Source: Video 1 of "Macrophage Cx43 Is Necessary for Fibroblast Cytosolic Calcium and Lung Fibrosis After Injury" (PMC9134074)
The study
The authors ask how macrophages and fibroblasts communicate in the mouse lung after injury with bleomycin, a drug used to model lung fibrosis. They use calcium imaging, co-cultures and cell-specific gene deletion in mice.

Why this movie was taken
It is the steady-state (no bleomycin) condition, to be compared with slices from mice 7 days after bleomycin. A living 400 µm lung slice, kept at 35-37°C, is filmed by two-photon microscopy with a 20x objective. The mice are Col1a2-CreERT2: R26-LSL-Salsa6f: MacBlue. Salsa6f, tdTomato fused to the calcium sensor GCaMP, is switched on in fibroblasts: tdTomato (red) marks the cell and GCaMP (green channel) brightens when cytosolic calcium rises. MacBlue (CFP, blue) is included to show monocyte-derived macrophages. Colours are inferred from the fluorophores. Single panel. The caption gives 5 min with an image every 5 s, but this file has only 13 frames, so the time per frame is uncertain. No clock or scale bar is seen in the frames shown.

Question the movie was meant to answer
What is the calcium signal in fibroblasts of uninjured lung, and does it change over time?

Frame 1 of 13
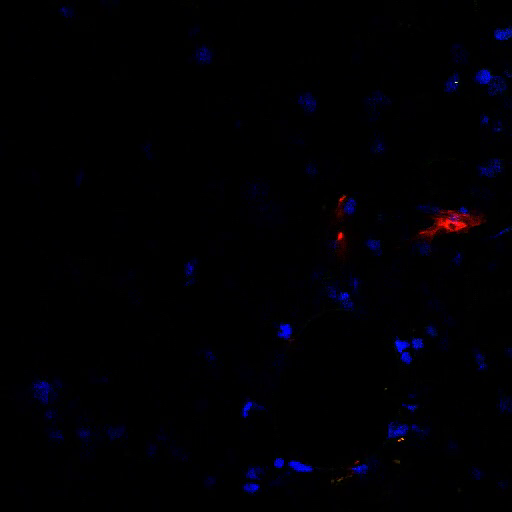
The fibroblasts in this uninjured lung appear to be at low calcium: their tdTomato is clear, while the GCaMP channel is faint over their cell bodies, only about 8% as bright as tdTomato on this display. Fibroblasts build and maintain the matrix that supports the alveoli, airways and vessels. In other work, cells keep cytosolic calcium low by pumping it out or into the endoplasmic reticulum, and ligands such as ATP, or stretch, can release it or let it in. Because Salsa6f fuses both reporters, a dim GCaMP beside bright tdTomato argues for low calcium rather than missing sensor. The faint signal does exceed empty background, but sensor-free MacBlue cells show nearly half as much in that channel, so it may be basal GCaMP or spill-over.

One fibroblast spreads branched processes around a dark centre, probably the nucleus, from which Salsa6f is excluded in other cells (PMC5747524). Nearby, thin tdTomato segments probably belong to fibroblasts crossing the optical plane. Few fibroblasts are labelled, perhaps because recombination is incomplete.

MacBlue cells are far more numerous, rounded or irregular, scattered through the tissue and around a large empty space, probably an airway, vessel or airspace. Some lie against fibroblasts, close enough for signalling, though contact is unproven. Small spots near that space are relatively much stronger in the GCaMP channel than the fibroblasts are, as broad-spectrum autofluorescent matrix would be.

One frame cannot exclude transients; the following frames test whether this quiet state holds without bleomycin.

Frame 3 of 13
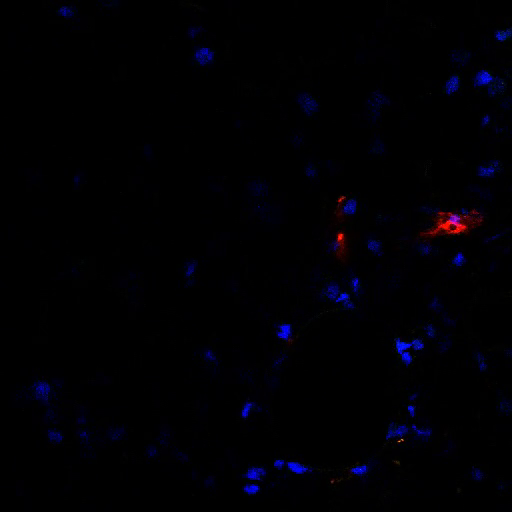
The fibroblasts stay at low calcium: across these three frames the faint GCaMP-channel signal keeps the same proportion to tdTomato in the branched cell and shows no clear jump in the thin segments. tdTomato itself shifts, falling slightly in the branched cell and in the segment farther from the large space and rising by about a quarter in the nearer one, because the plane of focus is moving. The fused reporter lets that be told from a calcium rise, although a transient falling between images would be missed.

A MacBlue cell that was faint in the first frame now overlaps the branched fibroblast clearly beside its probable nucleus, yet no GCaMP rise follows. If the two cells do touch, proximity alone is not raising the fibroblast's calcium here. The overlap probably does not mean a macrophage has arrived, because other MacBlue cells brighten or fade in place while the fibroblast's outer processes thin, which fits the focus shift. A MacBlue cell in the cluster at the rim of the large space now reaches its neighbour by a narrow bridge across a former gap, either a short process or one brought into focus.

Most MacBlue cells keep their positions, as expected of largely sessile cells; interstitial MacBlue cells in explanted uninjured lung mostly pause and extend protrusions (PMC4521583). Several dual-channel spots near the large space dim in both channels together, and a bright speck on a distant MacBlue cell disappears, which favours autofluorescence or debris leaving focus over calcium signalling.

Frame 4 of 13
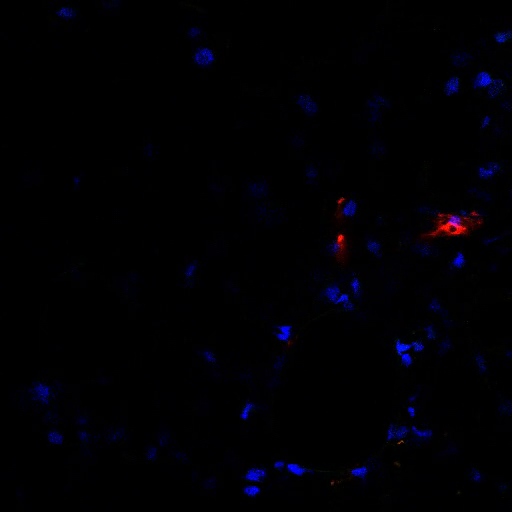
The fibroblasts remain at low calcium: the faint GCaMP-channel signal keeps its small proportion to tdTomato in the branched cell and the thin segments, while tdTomato stays about as bright as in the previous image. The MacBlue cell overlapping the branched fibroblast is still there, so, if the two touch, this continued closeness has not produced a visible calcium rise. A lasting increase is unlikely, since it should appear in successive images; a brief spike between them could still be missed.

The MacBlue cells keep their arrangement around the large space, including the small clusters at its edge, and none clearly migrates. One cell on that edge, already indented at the start, looks more deeply notched. It may be reshaping its border, but its straight-edged outline also fits slight tissue movement during scanning, as neighbouring cells and fibroblasts shift together by a small amount. One image cannot establish active membrane movement, and the adjacent faint tdTomato structure shows no clear GCaMP response.

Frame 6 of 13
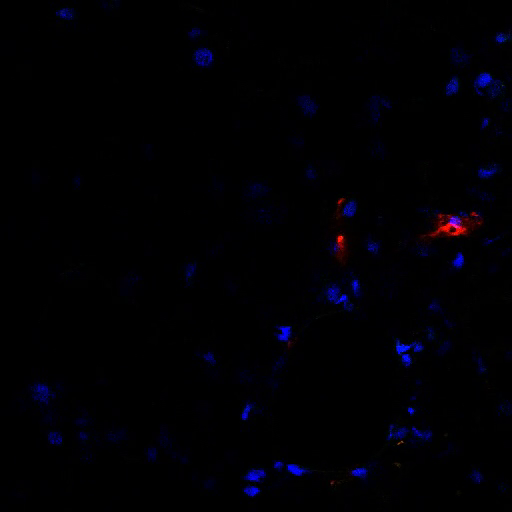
The fibroblasts stay at low calcium through two more images: tdTomato still fills the branched cell and thin segments, and the faint GCaMP-channel signal does not rise relative to it in any of them. The MacBlue cell overlapping the branched fibroblast remains in place, again without a calcium response, so nothing seen so far suggests ongoing macrophage-triggered signalling in this uninjured slice.

The MacBlue cells hold their positions but differ slightly in outline. The cell notched earlier at the edge of the large space has a slightly shallower notch now, so that change was not a sustained retraction; tissue movement during scanning or small membrane fluctuations could explain it. Another, far from the space, now shows a thin crescent beside its rounded body. It could be a process, since sessile MacBlue cells in explanted lung extend protrusions (PMC4521583), or an adjacent cell entering the optical plane.

A faint curved line, present since the start, follows the rim of the space and is probably autofluorescent elastic matrix in its wall. The small dual-channel spots below the space show no abrupt gain or loss in the GCaMP channel, and they lie outside any recognisable fibroblast body.

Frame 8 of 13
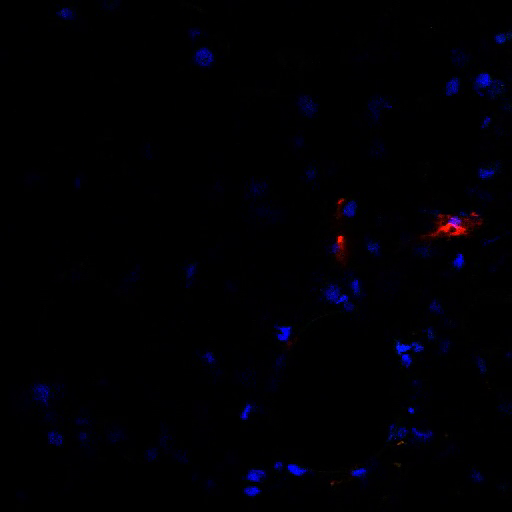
The fibroblasts remain at low calcium: the GCaMP channel stays faint in the branched cell and both thin segments, still about a tenth of tdTomato or less, while tdTomato is steady. By the eighth image, no sustained rise or repeated calcium activity has been captured, consistent with quiet fibroblasts in uninjured lung. Only a few labelled cells are in view, however, so this does not describe the whole population.

The MacBlue cells also stay in place, including the one overlapping the branched fibroblast. Far from the large space, the crescent beside the rounded MacBlue cell is clearest in the seventh image and still present in the eighth, without lengthening, so it gives no evidence of a process that keeps growing. The notched cell at the rim and a narrow, curved cell on the same side of the space vary slightly in outline without travelling. They may be making small membrane movements, but a slight focus shift could produce the same changes. The dual-channel spots beneath the space persist, still favouring autofluorescence.

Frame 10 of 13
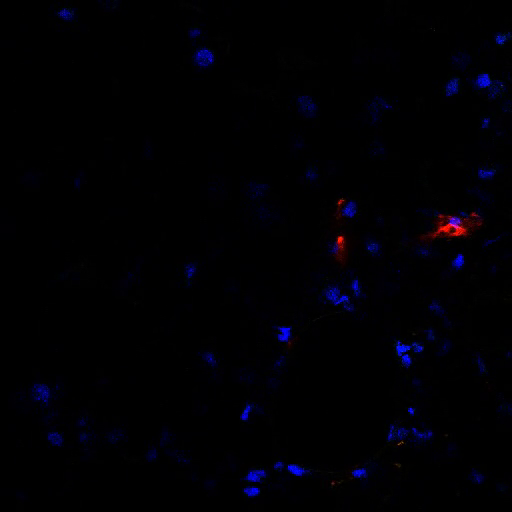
The fibroblasts stay at low calcium through these two further images: the GCaMP channel remains faint in the branched cell and both thin segments, with no sustained change relative to tdTomato, which holds steady. Ten images without a visible rise make frequent, long-lasting calcium elevations unlikely in these few cells, though rare or brief ones could still be missed.

The MacBlue cells keep their positions, including those beside or overlapping the fibroblasts, so there is no sign of recruitment toward them. Far from the large space, the crescent beside the rounded MacBlue cell has now vanished while the cell body stays put: it was either a short-lived process that withdrew or a neighbour that left the optical plane. The cell at the rim of the large space remains notched, and its indentation has deepened and shallowed slightly without displacement. This fits tissue jitter during scanning better than directed crawling, although small membrane fluctuations remain possible. In the cluster across the space, the bridge between two MacBlue cells is fainter but not lost. The faint line along the lower rim and the dual-channel spots beside it persist, which supports autofluorescent wall matrix over a calcium response.

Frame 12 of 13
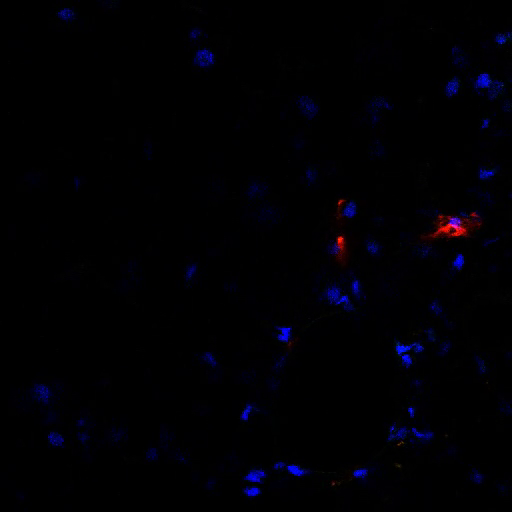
The fibroblasts stay at low calcium: the GCaMP channel remains faint relative to tdTomato in the branched cell and both thin segments through two more images, while their tdTomato neither dims nor spreads. The MacBlue cell overlapping the branched fibroblast and those beside the thin segments hold their places, so continued closeness still brings no visible calcium rise. Nothing in this movie drives the sensor upward, however, so a small rise below detection remains possible, and the bleomycin slices matter as a comparison if imaged with the same settings.

In the cluster at the rim of the large space, the narrow bridge joining two MacBlue cells is distinct again after fading over the previous two images. This is not a first contact, because the same bridge has been visible since the third image. One cell may be holding a short process against its neighbour, but a slight focus shift could also make an existing contact fade and return, and neither cell body has moved.

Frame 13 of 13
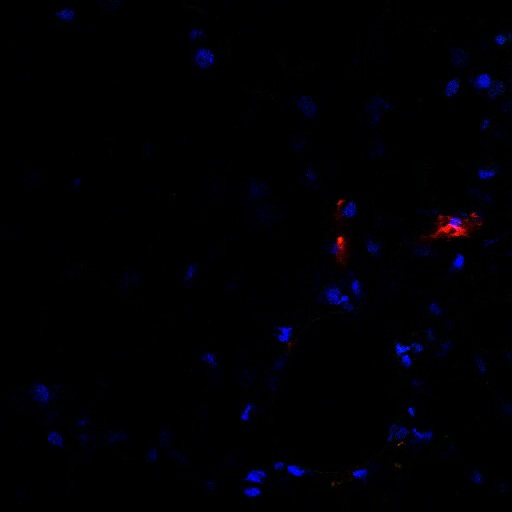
The fibroblasts end the movie at apparent low calcium: the GCaMP channel is still faint in the branched cell and both thin segments, and its proportion to tdTomato is close to that at the start. tdTomato has not stayed constant, since it is about a fifth lower in the branched cell and about half higher in the segment nearer the large space than in the first frame. The GCaMP channel falls or rises roughly with it, as a change of focus through a calcium-quiet cell would give. Across the images examined, the answer for these few uninjured-lung fibroblasts is therefore a low signal with no clear calcium change over time. Probably their calcium pumps keep pace with any small leak or entry, and no strong stimulus is reaching them, though rises that are brief or below detection remain possible.

The MacBlue cells also finish in place, including those against fibroblasts. In the cluster at the rim of the large space, the bridge between two cells has thinned again, so its strength has wavered without either cell body moving; flicker, slight focus shift or a small process remain possible. The small spots beneath the space are still present, without a GCaMP-channel change beyond their earlier flicker, and lie outside any recognisable fibroblast body, so they are probably autofluorescent.

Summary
In other work, cells keep cytosolic calcium low by pumping it out or into the endoplasmic reticulum, until ligands or stretch let it rise. The few labelled fibroblasts in this uninjured slice appear to stay in that resting state. In the branched cell and two thin segments, tdTomato persists from frame 1 to 13 while the GCaMP channel stays faint, about 8-12% of tdTomato on this display. tdTomato shifts early, falling by about a fifth in the branched cell and rising by about half in one segment; the GCaMP channel roughly follows it, as expected from a focus shift. The 13 frames cover about 1 min if they are 5 s apart, or about 5 min if they are about 25 s apart. The longer span is likelier, because the companion day 7 file also holds only about a fifth of its captioned images.

MacBlue cells are numerous and almost stationary, including around the large space, whose identity is unknown. The whole tissue shifts slightly together, mostly in frames 2-6. From frame 3 onward one MacBlue cell overlaps the branched fibroblast more clearly, most likely through that shift, and no calcium rise follows. A bridge links two MacBlue cells at the rim from frame 3, with varying strength, and a crescent beside another appears in frame 6 and is gone by frame 10. Dual-channel spots near the space dim early in both channels and are probably autofluorescent matrix.

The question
The movie answers it mostly. Fibroblast calcium signal is low, with no clear change over time: in the branched cell the GCaMP-to-tdTomato ratio stays within 0.076-0.088 in every frame. The faint signal exceeds background but may be basal GCaMP, spill-over or both. In the companion day 7 movie the same ratio is about 0.10-0.34 across the fibroblasts, and in the two largest it fluctuates between about 0.24 and 0.35, so the reporter signal can be higher and can change. That fits more calcium signalling after bleomycin, but only if acquisition and display settings match, which is not known. The other limits are the few fibroblasts, one slice per condition, the uncertain interval and possible missed brief transients.

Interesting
1. Each of the three main tdTomato structures has a MacBlue cell beside or overlapping it throughout, and a faint fourth lies by the notched rim cell. This could be a resting macrophage–fibroblast niche. Confidence is low, because MacBlue cells are common and depth is unresolved. Three-dimensional stacks compared with randomised cell positions, plus a membrane or contact marker, would test it.

2. MacBlue cells are already abundant without bleomycin and barely move. In uninjured lung, MacBlue marks monocytes and alveolar macrophages, while most interstitial macrophages lack it, and patrolling cells average about 10 µm/min in large vessels (PMC4521583). These could be interstitial monocyte-derived cells, alveolar macrophages or monocytes halted without blood flow. Confidence is high that they are stationary here but low about identity. Intravenous anti-CD45 before slicing, with SiglecF and vessel staining, would separate these.

3. The rim cell's notch, the bridge and the short-lived crescent all change while cell bodies stay put, perhaps through the protrusive scanning described for sessile interstitial MacBlue cells (PMC4521583). Confidence is low, because scanning jitter or focus shift fits too. Faster volumetric imaging, registered to the fibroblasts and compared with fixed slices or actin inhibition, would distinguish these.

